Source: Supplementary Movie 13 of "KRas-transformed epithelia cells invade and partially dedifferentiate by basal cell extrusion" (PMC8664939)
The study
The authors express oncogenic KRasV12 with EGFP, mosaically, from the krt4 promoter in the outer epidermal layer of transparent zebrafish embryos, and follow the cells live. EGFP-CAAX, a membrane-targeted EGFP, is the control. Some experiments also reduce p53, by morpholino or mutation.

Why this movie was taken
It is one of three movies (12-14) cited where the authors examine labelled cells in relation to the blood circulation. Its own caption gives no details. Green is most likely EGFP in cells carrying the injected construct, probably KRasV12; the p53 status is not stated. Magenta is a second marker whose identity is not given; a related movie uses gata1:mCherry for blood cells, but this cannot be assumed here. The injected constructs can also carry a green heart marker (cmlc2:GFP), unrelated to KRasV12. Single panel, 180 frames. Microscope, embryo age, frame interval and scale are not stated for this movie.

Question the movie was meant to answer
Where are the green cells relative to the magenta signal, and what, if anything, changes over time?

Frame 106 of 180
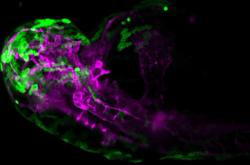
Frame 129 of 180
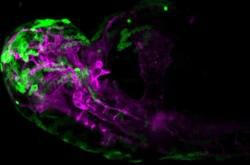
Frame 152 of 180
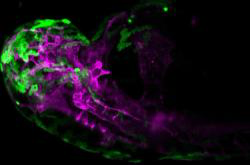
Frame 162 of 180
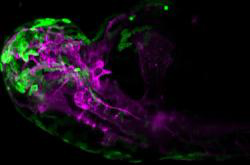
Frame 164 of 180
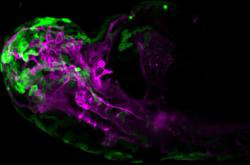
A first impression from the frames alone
Two one-frame rows of EGFP dots on nearly the same path, with a visible gap in the first. Seen: at frame 118 compact dots form a row across the field, with a gap between an upper series and a lower group; a similar row is noted at 131, absent in flanking frames. At 119-120 EGFP shows farther along the route. Established: blood crosses the yolk toward the heart in the common cardinal vein of young zebrafish. Inference: if one body was recorded in successive optical slices, the row is an accidental velocity trace, and uneven spacing could report pulsatile flow or passage out of the sampled depth. Alternatively it is a short train or cluster of cells, which would matter for what is being carried. Retained shape and a repeated path argue against random noise.

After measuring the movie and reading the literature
Dotted rows are probably one cell imaged repeatedly
Two single-frame rows of green dots over the yolk of one zebrafish embryo are real, but are most likely one green body per row carried in the blood while the microscope took one slice after another; the apparent gap is a place where the body looked dimmer, not a missing step.

The test that would decide this, inspecting the unprojected z-stack, cannot be run. Whether each row is one body is therefore inferred.

Seen: in one embryo, 2 of 180 frames (118 and 131) carry a clear row of compact green dots over the faint magenta fan on the yolk, absent in adjacent frames. A third, faint row is in frame 77. The caption identifies magenta as kdrl:mCherry vessel and green as EGFP-dt-KRasV12; that the fan is the common cardinal vein is inference.

The gap in frame 118 is not a missing step. A faint dot lies at the expected position; none of 150 simulations without it produced such a fit. Frame 131 has no gap. Steps widen from under 4 px to about 6 px along both rows. The gap thus gives no evidence for a pulse or stop. Dimming through focus, sheet edge or shadow is plausible but untested.

Compression does not break a smooth line into such dots. The best account, about two in three, is one circulating body per row, caught in successive light-sheet slices and flattened by projection, as the Methods allow. Independent trains of cells with 10% spacing scatter would match as closely in 0.1% of simulations, though very regular trains (5% scatter) would in 5%.

Several measurements do not help this reading. Dot widths are equal in 131 but less so in 118, and dot brightness ranges so widely (flux 86-1774) that it is only compatible with single bodies, whose isolated examples span 445-1620. The two clear rows share phase to 0.20 px, which free timing gives in about 1-9% of trials. Vessel signal is also slightly high at the dot positions in 6 of 6 windows, although far weaker than an injected 10% band. Fixed optical planes may therefore set part of the pattern; frame 77, which drifts off that grid by up to 1.8 px, argues against this being the whole cause.

No comparable row appeared in 3 of 3 other movies opened, but none shows this field and one was uninformative. The paper reports circulating and stuck KRasV12 cells; I found no mention of these rows in the text, figures or supplement passages examined. The nearest other paper read, PMC8284633, notes that sequential slices cannot capture moving blood cells. This is most likely real circulating material drawn out into dots by the acquisition, not a new biological behaviour.

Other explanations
1. Fixed sampling planes across an inclined vein set the dot positions (0.16). For: phase agreement of 118 and 131; first three dots of 77 lie within 0, 0.2 and 0.4 px of 131; vessel mean signal at the dot positions is above the median shift in 6 of 6 windows (rank 0.56-0.93). Against: the last two dots of 77 are off by 1.4 and 1.8 px; the vessel effect is small (0.24 against 0.98 for injected 10% bands). Not excluded; could combine with one moving body.
2. A train or cluster of cells (0.10). For: several dots in one projected frame; uneven brightness; less equal widths in 118. Against: the spacing match of 2 of 2 clear rows, unless cells are spaced to within about 5%.
3. Compression, duplicated frame or camera artefact (0.03). Against; rows differ in x.
4. Other (0.03).
Pulse or stop as cause of the gap: not supported in 1 of 1 gap, because the dot is present. Heart rate and slice time are unknown, so pulsation in general is untested. Leaving the sampled depth remains possible as the cause of dimming.

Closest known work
Nearest opened other than the source: PMC8284633 (passages). Same: it states that slice-by-slice acquisition with gating cannot capture moving blood cells, whose motion is not periodic. Differs: heart, snapshot light-field solution, no dotted track in passages read. Source PMC8664939 (opened): same movie and circulating KRasV12 cells, no dotted rows or speeds. PMC8222393, PMC8636484, PMC4221567: search openings only, not opened. What is left as new is only the description of this sampling pattern in this movie; repeated copies of moving objects in sequential projections are general imaging knowledge.

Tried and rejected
JPEG as source of dots: rejected. 3x3 centroids: replaced, as they pull toward pixel centres. Missing step at the gap: rejected by fit and simulation. Equal widths: first asserted from a shared-width fit, then tested; holds in 131, less so in 118. Single-body flux match: withdrawn as selective. Fixed grid: kept as a rival. Physical speed: not calculated, scale and slice interval unknown.

